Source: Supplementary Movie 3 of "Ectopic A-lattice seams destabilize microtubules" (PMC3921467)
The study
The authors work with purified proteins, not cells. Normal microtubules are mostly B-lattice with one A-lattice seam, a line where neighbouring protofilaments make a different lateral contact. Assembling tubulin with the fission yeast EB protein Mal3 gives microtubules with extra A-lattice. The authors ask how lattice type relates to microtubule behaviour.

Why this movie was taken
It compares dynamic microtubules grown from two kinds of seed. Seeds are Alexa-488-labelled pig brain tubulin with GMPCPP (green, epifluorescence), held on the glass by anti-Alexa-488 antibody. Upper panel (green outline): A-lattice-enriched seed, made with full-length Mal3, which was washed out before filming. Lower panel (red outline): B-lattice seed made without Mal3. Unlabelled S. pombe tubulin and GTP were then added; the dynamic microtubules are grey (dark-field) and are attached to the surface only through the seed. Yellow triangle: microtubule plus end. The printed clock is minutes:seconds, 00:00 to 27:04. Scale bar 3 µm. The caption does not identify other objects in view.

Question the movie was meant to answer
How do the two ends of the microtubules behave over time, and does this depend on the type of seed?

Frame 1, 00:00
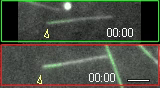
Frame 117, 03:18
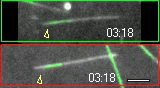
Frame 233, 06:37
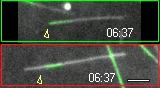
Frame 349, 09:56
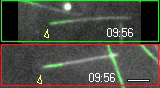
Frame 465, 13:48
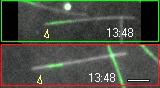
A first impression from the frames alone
Catastrophe comes far more often at the A-lattice-enriched plus end, with no difference in growth or restart. Seen: eleven complete losses plus one partial loss on the A-lattice-enriched seed. The B-lattice seed has two complete losses and a third under way at the end. Growth is about 0.4-0.5 µm/min at both plus ends, and both usually restart within a minute. Inference: one parameter, catastrophe onset, is altered, while tubulin addition and templating look normal. That fits a structural defect or lattice mismatch passed from seed to new polymer, since Mal3 was washed out. Residual Mal3, seed-end damage or chance could also explain it with one microtubule of each type.

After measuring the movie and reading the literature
Odd-lattice seeds give microtubules that collapse more often
In this movie the microtubule end growing from one seed made with Mal3 collapses 12 times (11 complete, one partial) against 3 times for one normal seed while growing at a similar speed, which is the paper's own result, plotted in its Figure 4 for what appear to be these same two microtubules.

What this movie cannot test comes first: it has one microtubule of each type, so it cannot test seed-to-seed variation, inheritance of lattice, or cause.

A microtubule grows steadily, then suddenly collapses (catastrophe). The reader saw far more collapses at the plus end on the A-lattice-enriched seed. The counts hold: 11 complete losses and one partial, against two complete and a third under way on the B seed, in 27.5 minutes. Growth is similar, 0.34-0.38 µm/min for B and mostly 0.32-0.41 for A, with scatter in short episodes. Evidence within the movie is modest. Per equal time, 12 against 3 gives p=0.035, but a stricter 9 against 3 gives 0.15; per growth time these are 0.008 and 0.043. An automatic detector finds 12 A losses at a low threshold but only 7 at high ones, so several are small. Restart cannot be compared usefully, with nine A delays and two B (p=0.12).

None of this is new. The abstract, Results and movie caption report similar growth and more catastrophe, and Figure 4d,e plots traces that match these two microtubules by eye. Pooled data put the effect at 0.33 against 0.25 per minute, a 1.35-fold ratio, p=0.005 on event counts. The fourfold gap here is a strong example beside a quiet control.

The interpretation is partly supported. A seed-linked structural cause is the authors' conclusion, and residual Mal3 is argued against by GFP-Mal3 being undetectable and by no significant change on adding Mal3. Several numbers cut against a firm reading: 50 µM limits overlap B, the B baseline in the Table 2 controls is 0.43 per minute, above any A value in Table 1, and many A seeds behave like B. 'Only catastrophe changes' fails for the population: the paper reports longer regrowth delay, more dithering with 50 µM seeds, faster minus-end shrinkage and more minus-end catastrophe. In this movie the minus ends show two A losses and one B loss.

Movie 4 shows an A-enriched seed with only short growths but no B control. Whether A-lattice contacts are inherited is unsettled: the authors say propagation is unclear, a later structural study saw no A-lattice arrangement in S. pombe tubulin with a Mal3 fragment, and mismatch defects raise catastrophe elsewhere. I judge a seed-linked structural contribution about 70% likely, inherited A-lattice specifically about 40%.

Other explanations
1. Chance or choice of example. For: one microtubule each; the paper captions 4e as an example 'often observed' and many A seeds are like B; this B microtubule has few events for the population (P about 0.05-0.12); fourfold here against 1.35-fold pooled. Against: pooled difference. Inflates the gap, about 90%; accounts for all of the gap in this movie, about 25%.
2. Protofilament number or lattice defects and not A-lattice itself. For: Mal3 seeds are all 13-protofilament, B seeds mixed; mismatch defects raise catastrophe elsewhere; S. pombe tubulin with Mal3-143 showed no A-lattice arrangement directly (different tubulin and construct from these pig seeds). Against: authors argue mixed B seeds already include many 13s, and dynamic S. pombe microtubules are mainly 13, which should match Mal3 seeds better. About 25%.
3. Residual Mal3. For: another group's Mal3 raised catastrophe threefold; authors speculate a few Mal3 may stay on seeds; Table 2 rises from 0.43 to 0.56 at 100 nM, reported as not significant. Against: no significant effect at any dose, and undetectable GFP-Mal3. About 5%.
4. Seed-end damage. Not excluded by the movie; does not readily explain losses starting 1 µm from the seed. About 5%.

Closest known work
PMC3921467 (opened): the source paper; same result, apparently the same microtubules. Nothing in the observation is left as new.
PMC8713758 (opened): protofilament-number mismatch defects raise plus-end catastrophe at a distance; drug-induced, not A-lattice seeds.
PMC9788831 (opened): seam number varies along brain-tubulin microtubules, with holes, proposed as an origin of catastrophes; structural, no catastrophe measurement in the passages read.
PMC5727398 (opened): S. pombe tubulin with Mal3-143 is mainly 13-protofilament B-lattice; no A-lattice arrangement directly seen. It questions the premise but did not test these pig seeds.

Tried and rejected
Splice, drift or clock artefact as the source of extra A losses: rejected, the green seed edge is stable and losses do not sit on the large frame-difference peaks. Blank frames after 919 excluded. Slower restart of this A seed: not seen, but only two B restarts exist. Automatic loss count as an independent check: useful for A, not for B because of my mask and end margin. One script failed and one stopped before the B fits; both redone in a check.

